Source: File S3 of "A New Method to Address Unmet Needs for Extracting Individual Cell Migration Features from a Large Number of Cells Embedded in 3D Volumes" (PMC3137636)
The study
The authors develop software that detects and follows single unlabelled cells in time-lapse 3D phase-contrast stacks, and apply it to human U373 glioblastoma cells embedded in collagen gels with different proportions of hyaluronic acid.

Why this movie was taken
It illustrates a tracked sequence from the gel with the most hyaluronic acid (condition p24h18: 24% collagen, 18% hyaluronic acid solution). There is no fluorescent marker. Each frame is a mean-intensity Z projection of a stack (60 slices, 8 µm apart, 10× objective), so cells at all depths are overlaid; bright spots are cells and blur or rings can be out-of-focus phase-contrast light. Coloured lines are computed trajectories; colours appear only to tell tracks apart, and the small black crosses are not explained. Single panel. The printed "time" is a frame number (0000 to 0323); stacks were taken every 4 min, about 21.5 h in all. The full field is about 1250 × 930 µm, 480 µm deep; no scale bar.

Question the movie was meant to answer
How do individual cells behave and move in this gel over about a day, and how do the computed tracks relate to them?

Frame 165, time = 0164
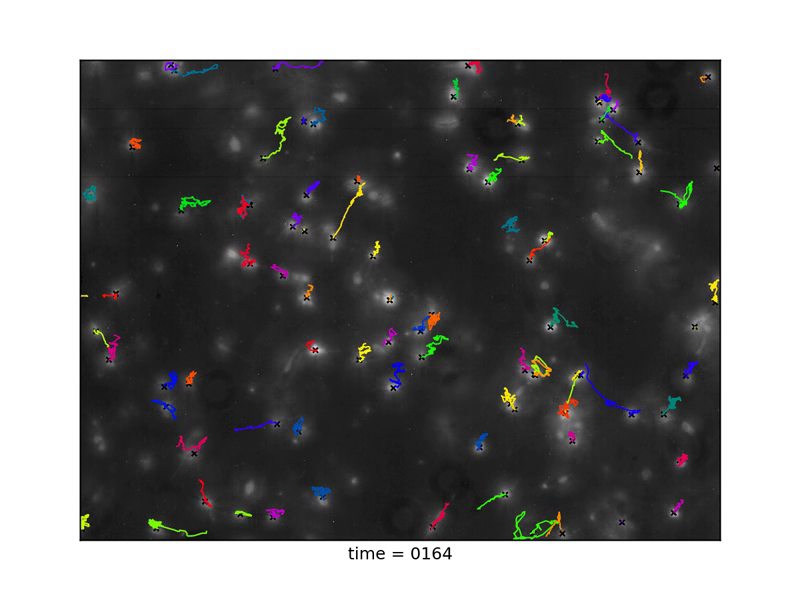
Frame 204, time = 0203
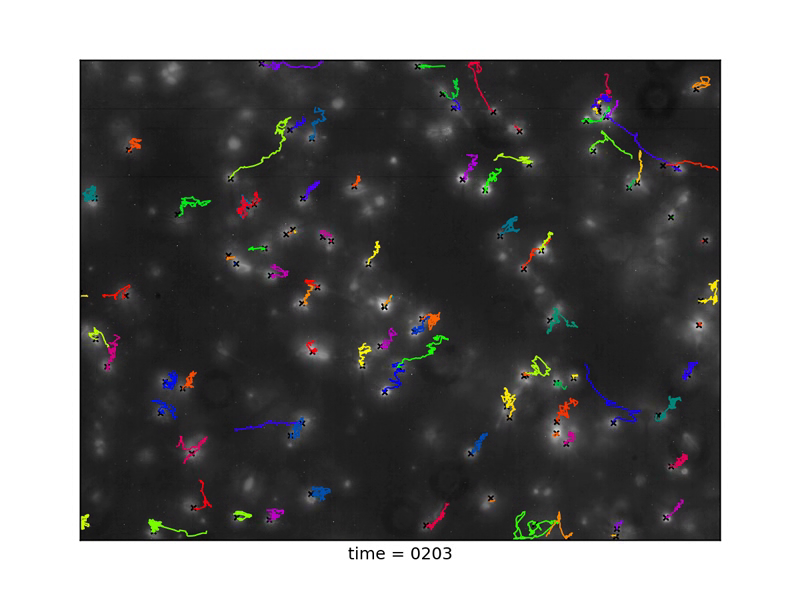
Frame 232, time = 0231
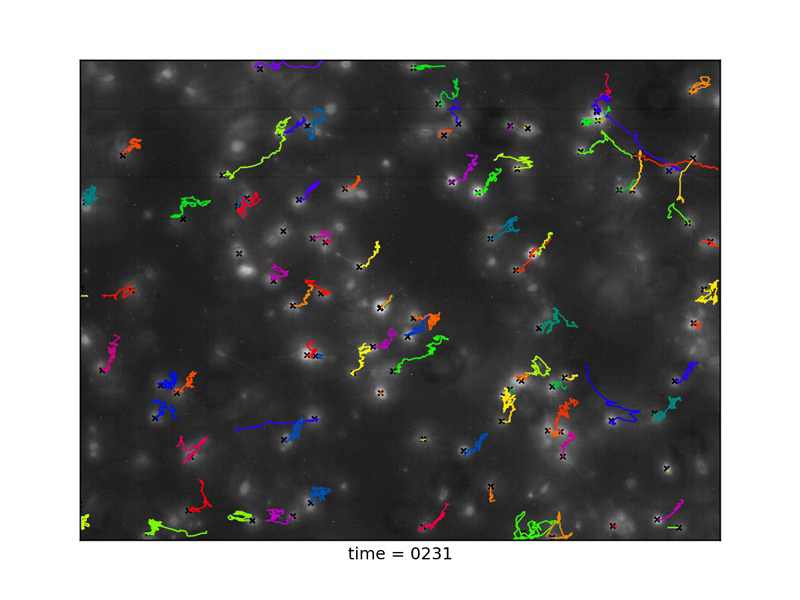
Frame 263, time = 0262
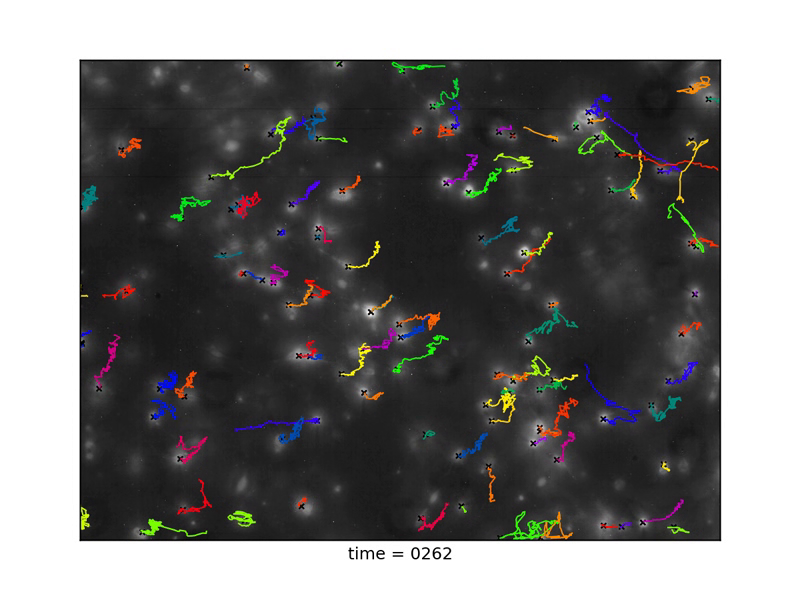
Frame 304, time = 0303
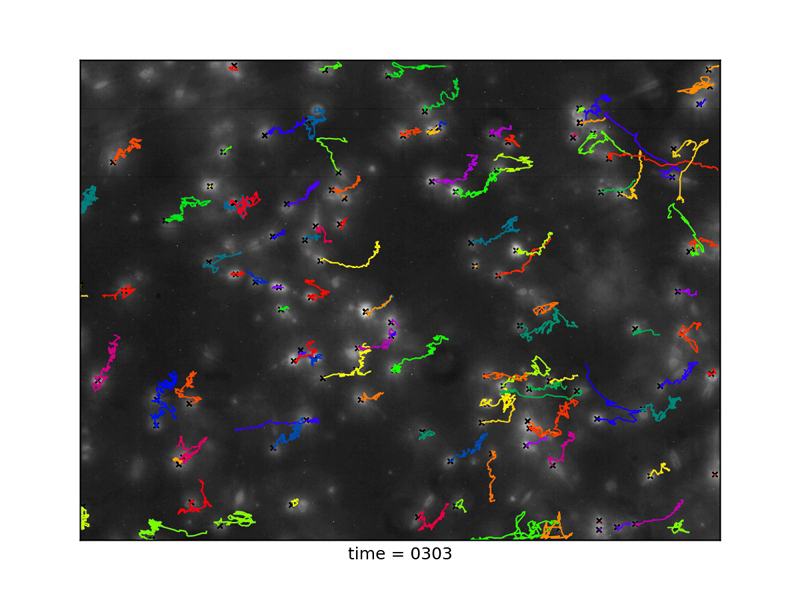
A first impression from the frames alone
Confined cells and an untracked particle share a two-phase, hook-shaped displacement: first down, then left. Seen in frames: from about frame 149 to 204, several apparently confined cells slide mainly downward or to the lower left. After that they slide mainly leftward. Their tracks end up as similar hooks, and the two neighbours above centre make nearly parallel copies of one another. A small, compact, untracked bright spot, which never shows a process or a burst, makes a similar excursion. Inference: the spot could serve as a natural fiducial separating passive from active movement. The turn in direction is hard to explain by steady contraction toward one focus. A change in which part of the gel is pulling, slippage at a gel edge, or stage drift in two episodes would fit better. My notes recorded the shift but not this shared shape or the particle.

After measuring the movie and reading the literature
The whole field drifts, carrying cells with it
Over a day, small specks all over the view move down and then left along nearly the same hooked path, so the gel or its holder was moving, and part of the distance the tumour cells appear to travel in this movie is passive carriage.

Two limits come first. No stage log, raw stack or second gel is available, so the cause of the motion and its bearing on the paper's dose comparison are untested. Everything counted here comes from one movie; S2 proved to be a crop of it (r = 0.992).

The first reader saw a few confined cells and one untracked speck slide down and then left. The pixels confirm this, and the movement is much wider than described. I removed the overlay and tracked compact spots independently of the authors' software. J-shaped paths run from edge to edge: in frames 149-204, 26 of 26 clean tracks moved down and 25 left; in 204-320, 21 of 21 moved down and left. Downward motion exists from the start. Leftward motion begins near frame 144-164 and peaks near frame 254 at about 9 um/h. The turn is gradual.

The named speck is a good fiducial: the other 41 particles predict its 46 px path to within 1 px. The three named cells follow the same phases but depart from the field by 6-12 px later. Before frame 149 the cells do not clearly follow it.

Is it the gel or the stage? Right-hand specks generally moved further left than left-hand ones, a shortening of 3.4 +/- 0.7% along x and almost none along y. That favours gel deformation. However, a deforming field predicts held-out specks clearly better than simple translation in only two of five intervals (20/26 and 13/17), and the gradient reverses in the last window. Deformation is therefore likely, not proven; stage or chamber drift may supply much of the mean shift, and shear with depth cannot be excluded. Cell traction as motor is inference.

The practical consequence needs no choice between these. The paper measures maximum distance from origin and reports a pro-migratory effect of hyaluronic acid; I found no drift correction in the passages read. Subtracting the particle field reduced that distance in 38 of 57 recovered tracks but not in 19; the median paired fall is 36%, and the group median drops from 6.9 to 3.7 um/h. Rotated or reversed fields raise it. Step speed does not change, so the paper's speed result is not explained this way. The control panel in Fig. 9a shows no shared hook, but a still figure cannot measure drift.

Correcting cells for passive dragging is established (PMC6478854). This is a new case of a known kind; particle tracking in the raw stacks of all four gels would decide its weight.

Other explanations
1. Stage, chamber or camera drift alone. For: direction nearly uniform, translation dominates, affine not better in 3 of 5 intervals. Against: x-gradient, smooth motion without a jump. Fig. 9a control has no shared hook, but may be another run and is cropped at another scale. As only cause 0.25; as contributor 0.55.
2. Depth-dependent shear of the gel seen in projection rather than in-plane strain. Not testable here. 0.15-0.2.
3. Chemotaxis or coordinated migration. Against: specks make the same path; in 204-320, 39 cells average -5.5 +/- 0.6 um/h in x against -6.8 for the specks. 0.02.
4. A local pull near the centre only. Against: present to every edge. 0.03.
5. Tracker or projection artefact. Against: independent tracker, untracked objects. 0.01.
6. Named particle is a motile cell. Against: 1 px residual. 0.01.
7. Magnification or focus change. Against: anisotropic strain, though eyy over 4-320 is -1.4 +/- 1.2%. 0.03.

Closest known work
PMC6478854 (opened by passages) is nearest: macrophages on collagen are dragged by contracting fibroblasts, beads mark the gel, and cell velocity is corrected for passive dragging. Same: passive carriage, fiducials, correction. Left as new: embedded glioblastoma cells in a hyaluronic acid gel, a field-wide turning drift, and its share of a published distance measure.
PMC9098560 (opened by passages): collagen displacements of micrometres close to migrating bladder cancer cells; not field-wide drift.
PMC3479126 (searched for drift, contraction, stage and background; no match): cell tracking in collagen.
PMC2764386 (abstract opening only): fibroblast-driven matrix contraction in time-lapse.
PMC11355451 (abstract opening only): stage drift corrected by frame alignment.
Six searches found no re-analysis of this dataset.

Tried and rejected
First cross detector found almost none and was replaced. Unfiltered spots gave noisier strain of the same sign over long intervals, but positive exx (+0.32 +/- 0.18%) in 294-324. Dark rings are static but cannot separate stage from optics. Cell-correction controls: field rotated 90 deg raises median MRDO to 9.0, reversed field to 12.1, time-reversed field leaves 6.3, true field 3.7. Translation-only correction does as well as affine (3.62, fell in 39/57), so the MRDO effect is no evidence for deformation. Tracks starting before frame 150 fell in only 14/25 (affine, p 0.037) or 15/25 (translation, p 0.076); later ones 24/32. Step speed is unchanged (27.4 against 27.7 um/h), so drift does not explain the average-speed result. S4 gave no usable test of vertical drift.

